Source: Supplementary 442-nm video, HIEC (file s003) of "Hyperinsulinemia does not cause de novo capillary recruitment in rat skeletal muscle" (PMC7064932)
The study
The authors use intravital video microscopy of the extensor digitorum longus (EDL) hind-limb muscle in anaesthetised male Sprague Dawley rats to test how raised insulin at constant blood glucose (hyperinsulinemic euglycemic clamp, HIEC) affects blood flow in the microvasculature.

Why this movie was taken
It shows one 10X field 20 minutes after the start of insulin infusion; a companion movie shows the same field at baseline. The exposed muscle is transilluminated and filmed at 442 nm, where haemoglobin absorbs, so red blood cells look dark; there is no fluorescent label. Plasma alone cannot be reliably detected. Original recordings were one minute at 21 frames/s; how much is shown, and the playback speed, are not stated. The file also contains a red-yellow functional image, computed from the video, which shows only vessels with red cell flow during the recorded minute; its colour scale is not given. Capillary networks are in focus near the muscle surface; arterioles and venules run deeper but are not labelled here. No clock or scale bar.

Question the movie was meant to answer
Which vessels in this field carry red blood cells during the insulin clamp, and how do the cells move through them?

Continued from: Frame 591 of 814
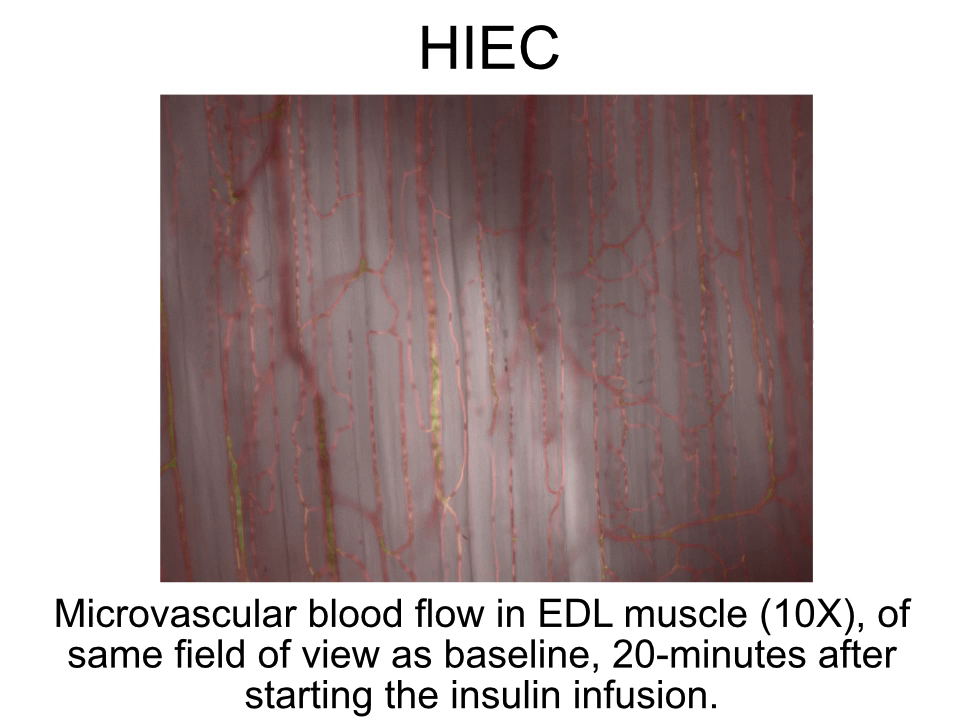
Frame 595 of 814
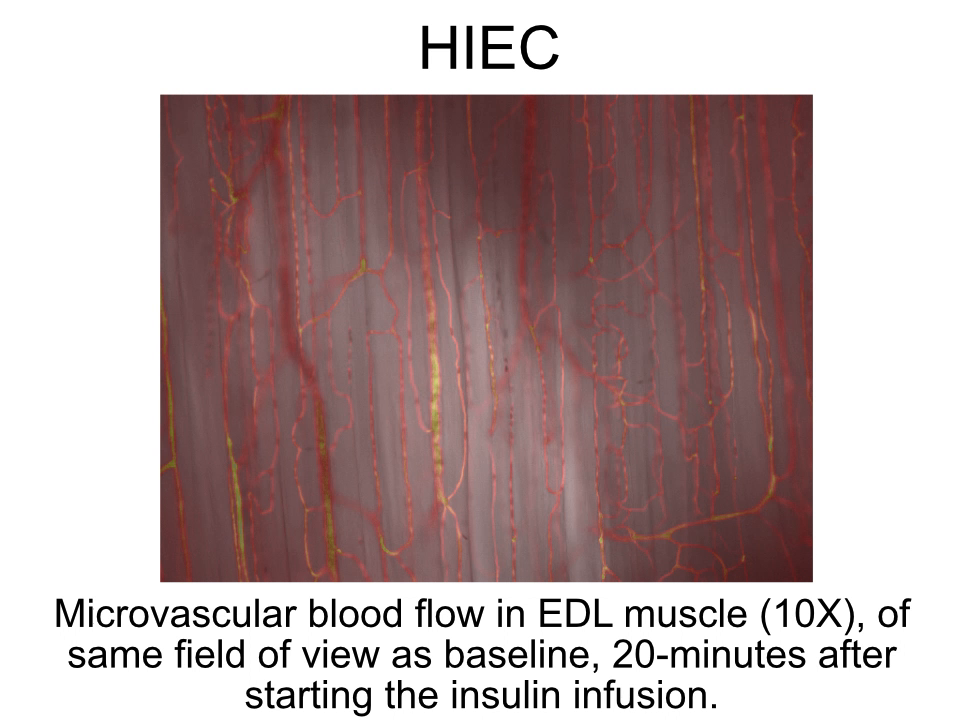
Most capillaries in this field carried moving red cells during the recorded minute, and the strengthening map now separates them from a few short segments that hardly did. The two short rows of dark cells between fibres hold their positions and spacing and are only faintly marked, while nearby single-file capillaries become continuous traces. This fits stalled or very slowly creeping red cells, perhaps where the pressure difference between a segment's two ends is small. Plasma could still pass them unseen, and the map is not yet fully blended in.

In the mesh drained by the mid-field venule, several cross-links are now traced between neighbouring capillaries, giving cells alternative routes. Lower down, a curved, strongly marked vessel connects to a fan of small branches. In the live frames, cells ran along it from its blurred deep end, some turning into the fan and the rest continuing to its far arch, where they divided again, and they moved faster than in any other vessel I could follow. It is therefore a supplying arteriole or its terminal branch. The deep vessels keep their calibre, so the sharper network reflects the map's fade, not new recruitment.

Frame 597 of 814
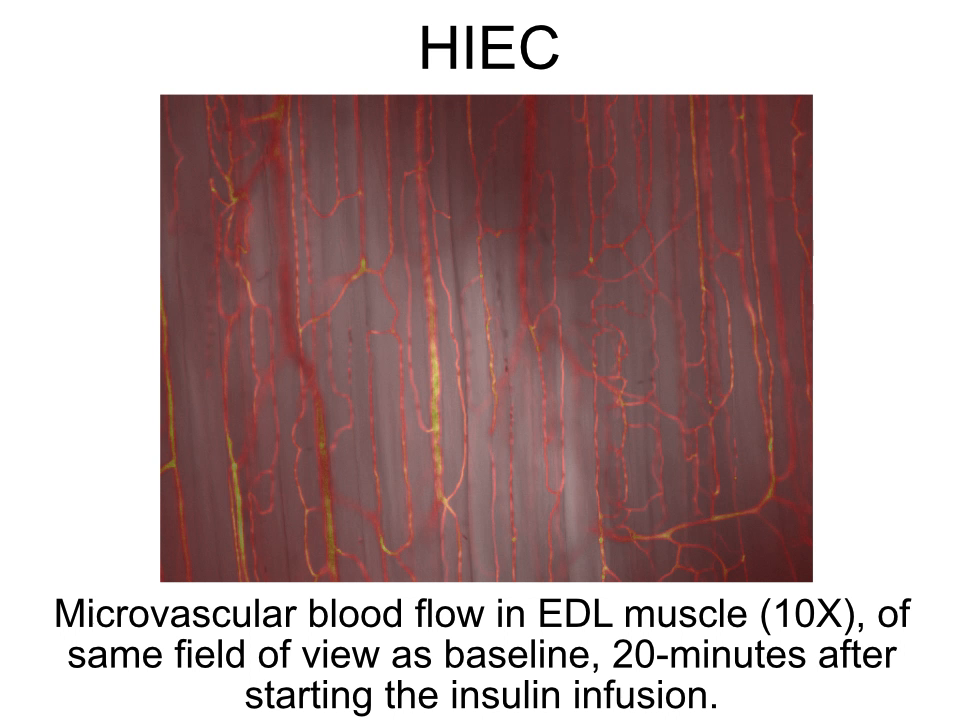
Red cell flow shows no new change over these two frames. The same capillaries, junctions and deep vessels are traced, only more firmly as the map fades in, and single-file cells still give many traces a beaded texture.

The row below the oblique link carries a faint tint at its cells, as expected if they crept: through the live frames they advanced by less than half a cell length. The other row, near the mid-field venule, lines up with a marked capillary farther down, in which cells appear to run toward the row while the row itself stands still. An unbranched vessel could not do both, so those cells must leave before reaching it, probably through an unseen branch into the depth of the muscle.

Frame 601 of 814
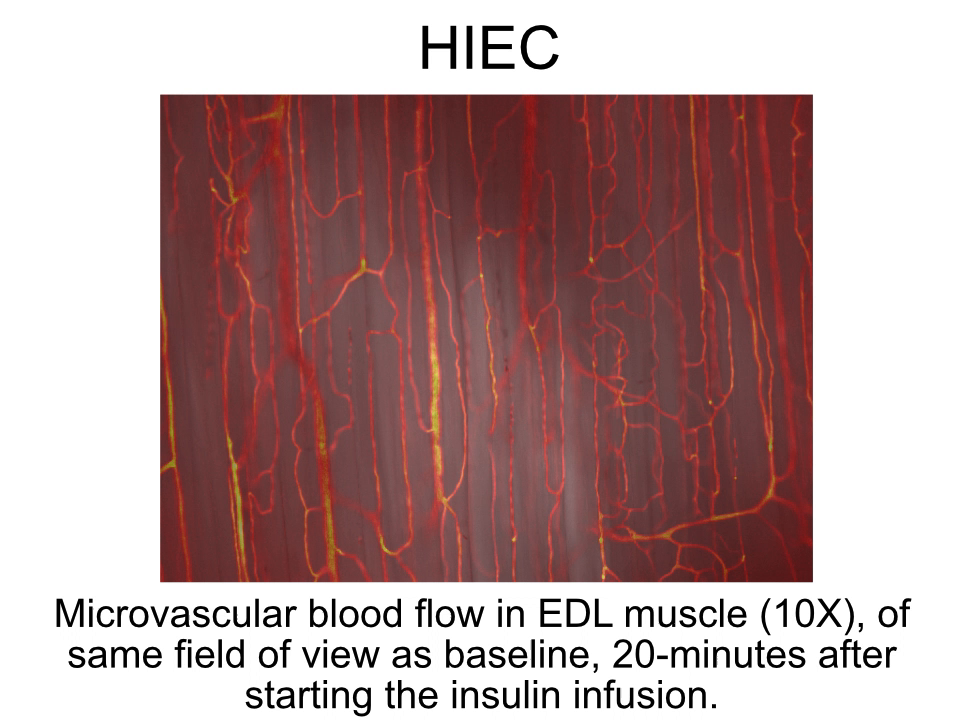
Perfusion shows no new change. The recorded minute's flow is simply being displayed more completely as the map replaces the live image. Single-file capillaries lose much of their beaded look because individual cells are fading from view, so smoother traces do not mean steadier or faster flow.

A curved capillary below the oblique link is now traced up to the link by its own faint, continuous limb, so cells passed freely through it, away from the link. The row of nearly still cells lies beside that limb, with a faint dotted tint, and points toward the curve's shoulder; it is probably a side branch that cells hardly entered or left. The row near the mid-field venule stays mostly dark, above a clearly traced segment, so it holds the more fully arrested cells, though plasma could still pass unseen.

Straight lines between several fibres remain unmarked, as expected of fibre borders. With no new routes and no clear change in deep-vessel calibre, any insulin effect still needs the baseline map.

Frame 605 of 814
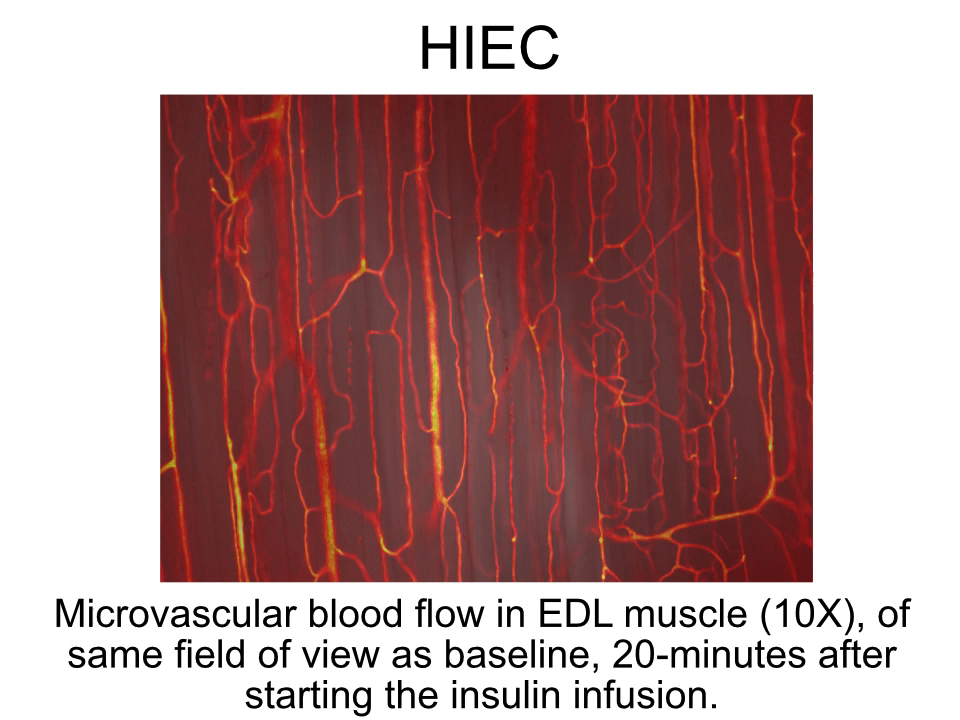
Perfusion shows no new change. The live cells are giving way to the summary of the recorded minute, so the stronger traces add no newly flowing capillaries.

The row below the oblique link gives a dotted signal, while the curved capillary beside it gives a continuous one. Freely passing cells average into a continuous trace. The dots mark cells that stayed almost in place and crept by less than half a cell length in the live frames, so absorption changed only around each cell.

The row near the mid-field venule looks graded: its upper cells stay dark, and a dotted, then firmer, trace begins just below. A defocused branch, along which cells drain into that venule, crosses close to this transition. If it joins there, it could carry off the cells arriving through the flowing lower part while the upper part stays still, but the two may only overlap at different depths. The deep vessels show no clear calibre change.

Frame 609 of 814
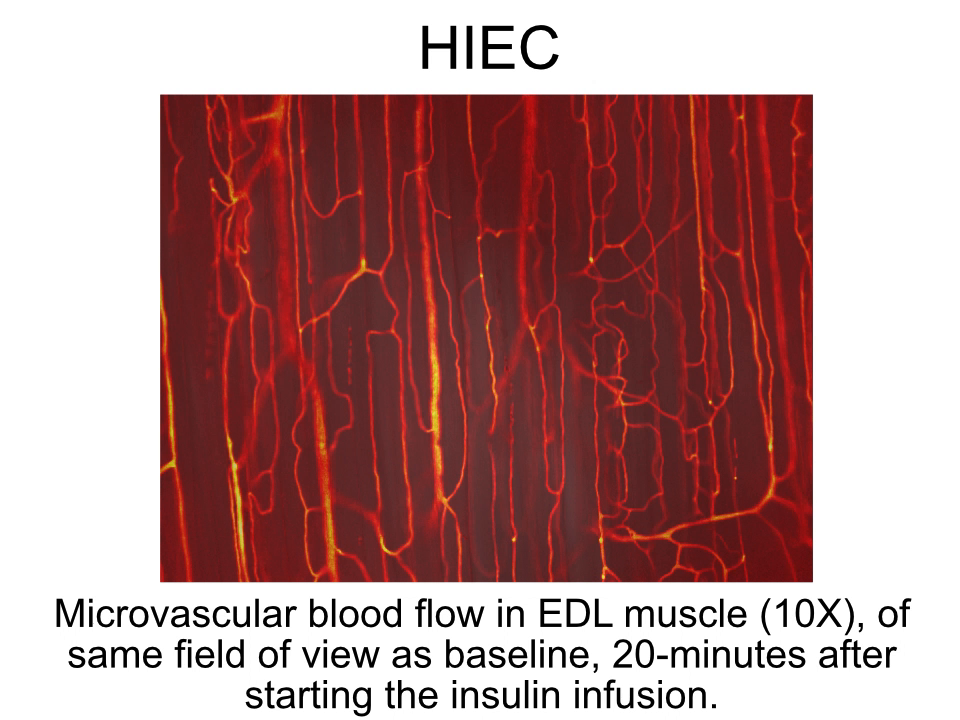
Perfusion shows no new change. The live cells are now nearly gone from view, which helps separate what the recorded minute's map contains from what was showing through it. The row below the oblique link keeps its dotted trace while the live image fades, so the dots belong to the map itself. They record red cells that held their places and crept forward slightly, since freely passing trains average into a smooth line, as in the curved capillary alongside and the paired capillaries nearby.

In the row near the mid-field venule, the dark upper cells fade with the live image and almost no flow trace replaces them, while the dotted, then firmer, trace below persists. The upper cells were nearly still throughout the live frames, though plasma flow past them remains possible. These quiet segments are few among many perfused capillaries, and nothing here ties them to insulin.

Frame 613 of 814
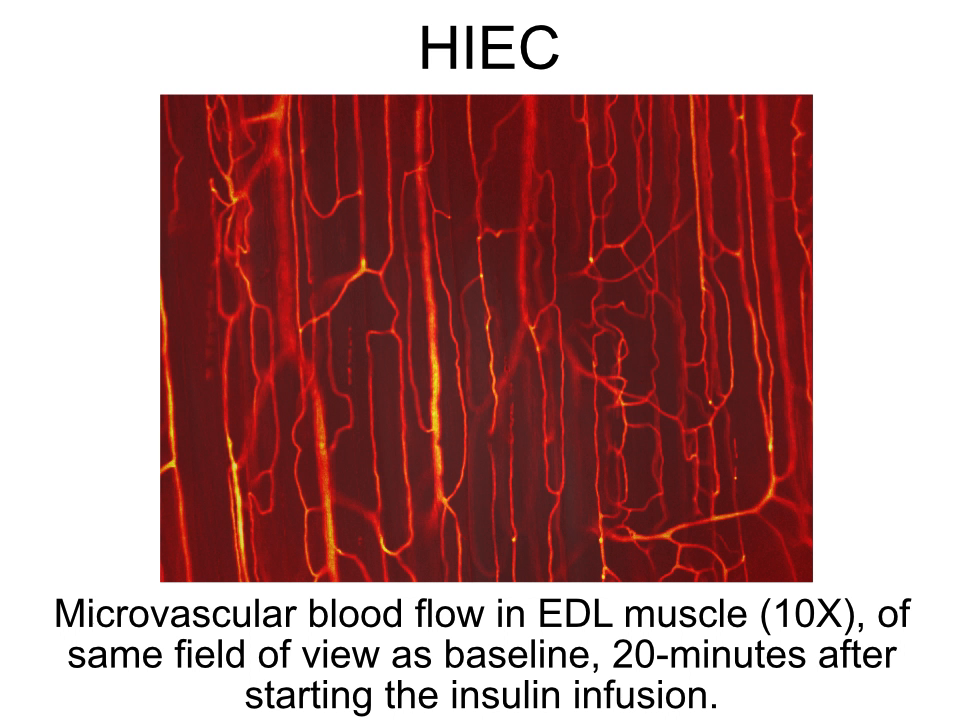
Perfusion shows no new change. The live image has almost gone, and the same flow traces remain, so what is left is very nearly the recorded minute's map alone.

With fewer live cells in view, the separation below the oblique link is plainer. A faint continuous limb leaves the link and runs down into the curved capillary, while the dotted segment lies beside it and points toward the curve's shoulder. Cells passed freely through the curve while those in the side branch barely crept, as would happen if pressures at the branch's two ends are nearly equal. Its far end cannot be traced, so this is a guess.

In the row near the mid-field venule, the dotted-to-firm trace persists below the nearly unmarked upper cells, still consistent with little movement there.

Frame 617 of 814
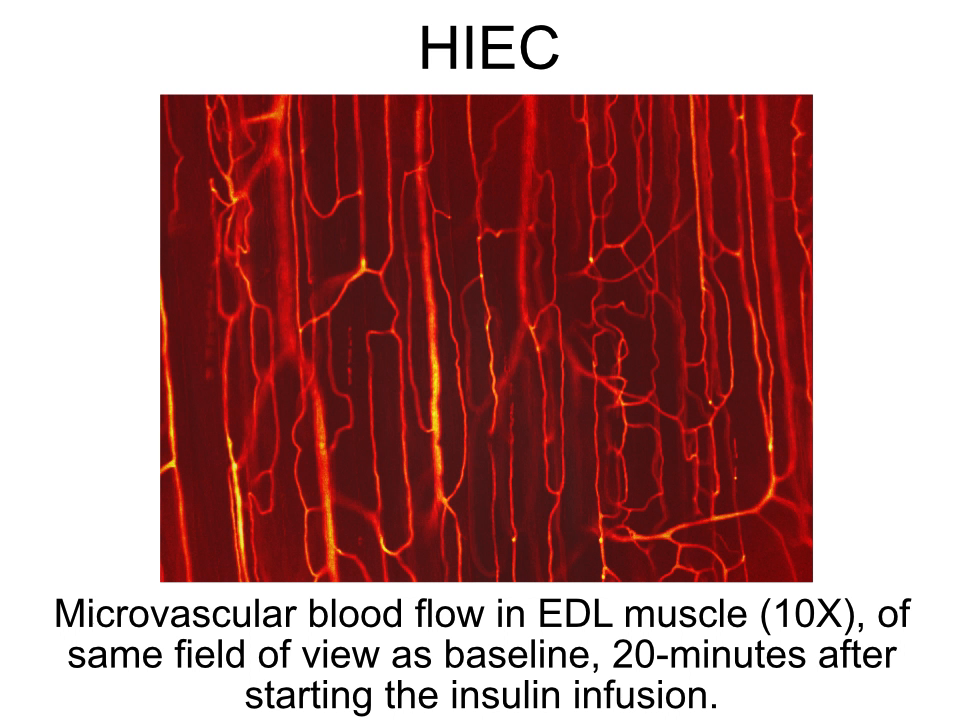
Perfusion shows no new change: the same routes stay traced as the last of the live image fades, so the field now shows almost purely where red cells moved during the recorded minute.

The clearer map shows that halting red cell movement is not confined to the two rows. Short dotted traces also mark a segment in the outer fibres beyond the wide venule, and another just above the curved arteriole in the lower network. In the live frames, cells in the outer segment swayed slowly back and forth by less than a cell length. Those above the arteriole shifted during the first 30 frames or so and then stayed parked. Neighbouring capillaries flowed freely meanwhile, as expected where little pressure difference drives a segment.

The side branch below the oblique link stays dotted beside its continuous neighbour, so the two are separate vessels. Whether insulin changed the number of such slow segments needs the baseline map.

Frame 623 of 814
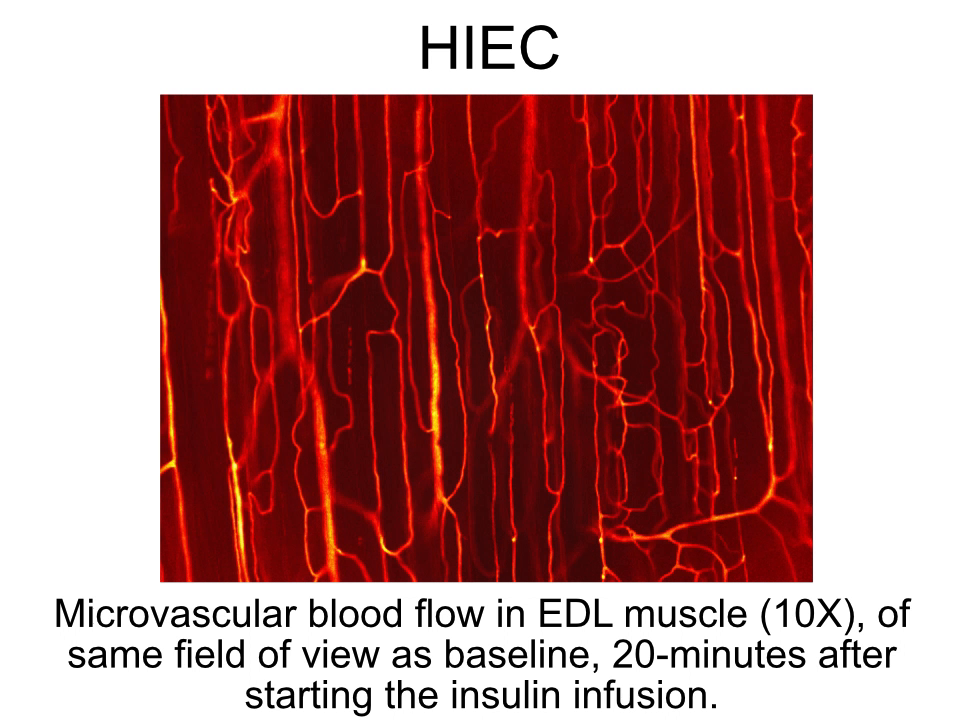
Perfusion shows no new change. The field now shows essentially only the summary of where red cells moved during the recorded minute, and as the tissue between vessels darkens, no capillary is added or lost. The dotted side branch below the oblique link and the dotted trace near the mid-field venule persist with the same spacing, so they belong to the map, which supports nearly still cells there.

Several capillaries carry a small, intense spot, and these do not all mean the same thing. At the branch point and low on the capillary below the mid-field dotted trace, absorption kept fluctuating throughout the live frames, so cells were passing all the time. These are probably places where the vessel turns into the depth of the muscle and cells seen partly end-on absorb more light, without flowing faster. The spot ending the short dotted segment above the curved arteriole is different: absorption there varied only in the first 30 frames or so, before a cell parked at that place. It records an early shift, not sustained flow.

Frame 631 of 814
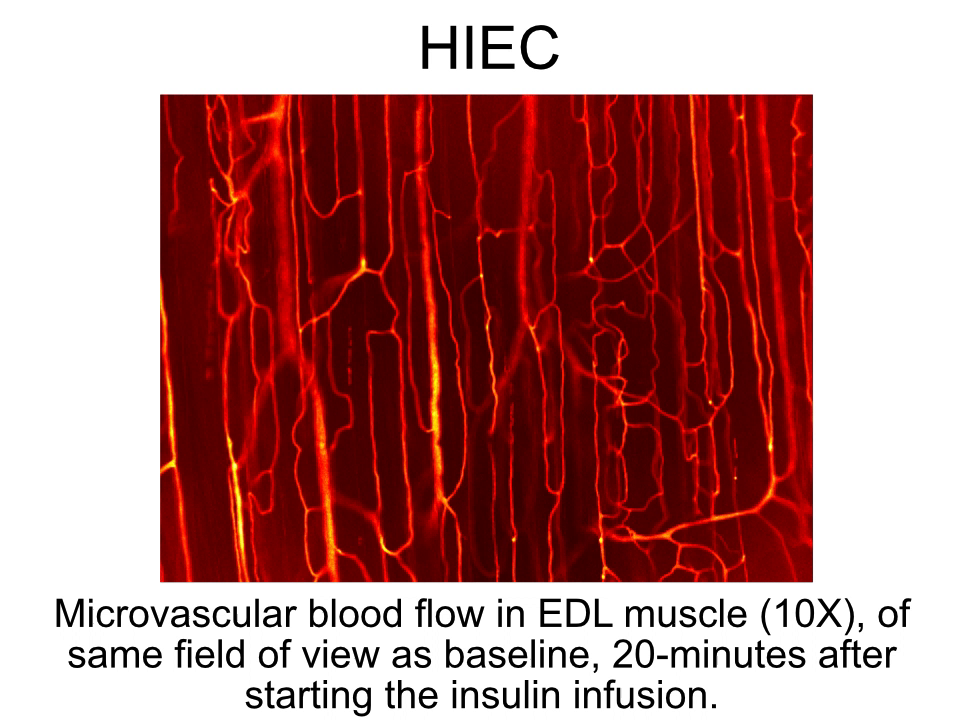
Perfusion shows no new change. The blend appears complete, and the flow map now stands as a fixed summary of the recorded minute, with the same capillaries, cross-links, dotted segments and intense spots in place. From here it can show where red cells moved, but not when, in which direction or how fast.

The paired capillaries illustrate this limit. Both are continuous traces, so the plasma gaps that passed through each of them have been averaged away, as has the shared direction of their flow toward the bend. The one farther from the wide venule is more strongly marked. Its cells did move somewhat faster in the live frames, but the map follows how much absorption varied over time, so bigger gaps between trains, or slightly sharper focus, could raise its signal as well. The slow single cells of the thin capillary beside the defocused mid-field vessel also leave a clear trace, which again shows that a strong mark need not mean fast flow.

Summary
Red cells reach these EDL fibres from an arteriolar branch point, pass through capillaries and cross-links in single file, and collect into venules. From the branch point, cells leave along the oblique link, a limb to the paired capillaries and two capillaries leading away. The pair's streams merge at a bend and drain through a deeper branch into the wide venule. The mid-field deep vessel and the defocused vessel also drain; the curved lower vessel supplies. From frames 1 to 573 these routes kept their direction while cell supply fluctuated. A shortage at the branch point (95–117) passed through all its daughters; later the pair thinned one after the other (283–381); twice the end of the oblique link lost its cells while the rest stayed filled (283–295, 387–405). Venule calibre stayed constant, and no capillary was lastingly gained or lost.

From 575 to 631 the computed map replaced the live image. Its growing strength was a fade, not recruitment.

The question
The movie answers which vessels flow: most visible capillaries, many cross-links and the wide deep vessels, with a few rows of nearly still cells. It also shows how: single cells and trains in a fixed direction, at speeds differing several-fold between vessels, with gaps lasting only a few frames at one place. Absolute speed is unknown without a scale and clock, plasma-only vessels would be missed, and map strength cannot be read as speed. In the companion baseline movie of this field, 33 matched segments gave a clear direction in both; all flowed the same way, and cells moved about 1.9 times farther per frame during the clamp (median). Slow tissue sway has a similar period in both movies (18 and 20 frames), which suggests similar playback. The change therefore looks like faster flow along existing routes, as reported for clamped Sprague Dawley rats in another study (PMC12055766). One field, compared before and after, cannot prove that insulin caused it.

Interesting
1. Cells appear about twice as fast as at baseline without new routes among those compared. Fairly sure of the difference, less of its cause. Time-matched saline infusions, with speed from the original 21 frames/s recordings, would test it.

2. Some rows barely moved (a fraction of a cell length over the live frames) beside freely flowing neighbours. Sure of the stillness; nearly equal pressures at the two ends is a guess. A dotted trace in the baseline map at the row below the oblique link suggests that slow segment predates insulin. Labelled plasma would show whether fluid still passes.

3. Neighbours sharing the branch point fluctuate together with transit delays, while unrelated capillaries do not. The emptied end of the oblique link suggests local flow can also shift at one junction. Fairly sure of the events; pressure as the cause is a guess. Measuring cell and plasma flux in every limb would test it.

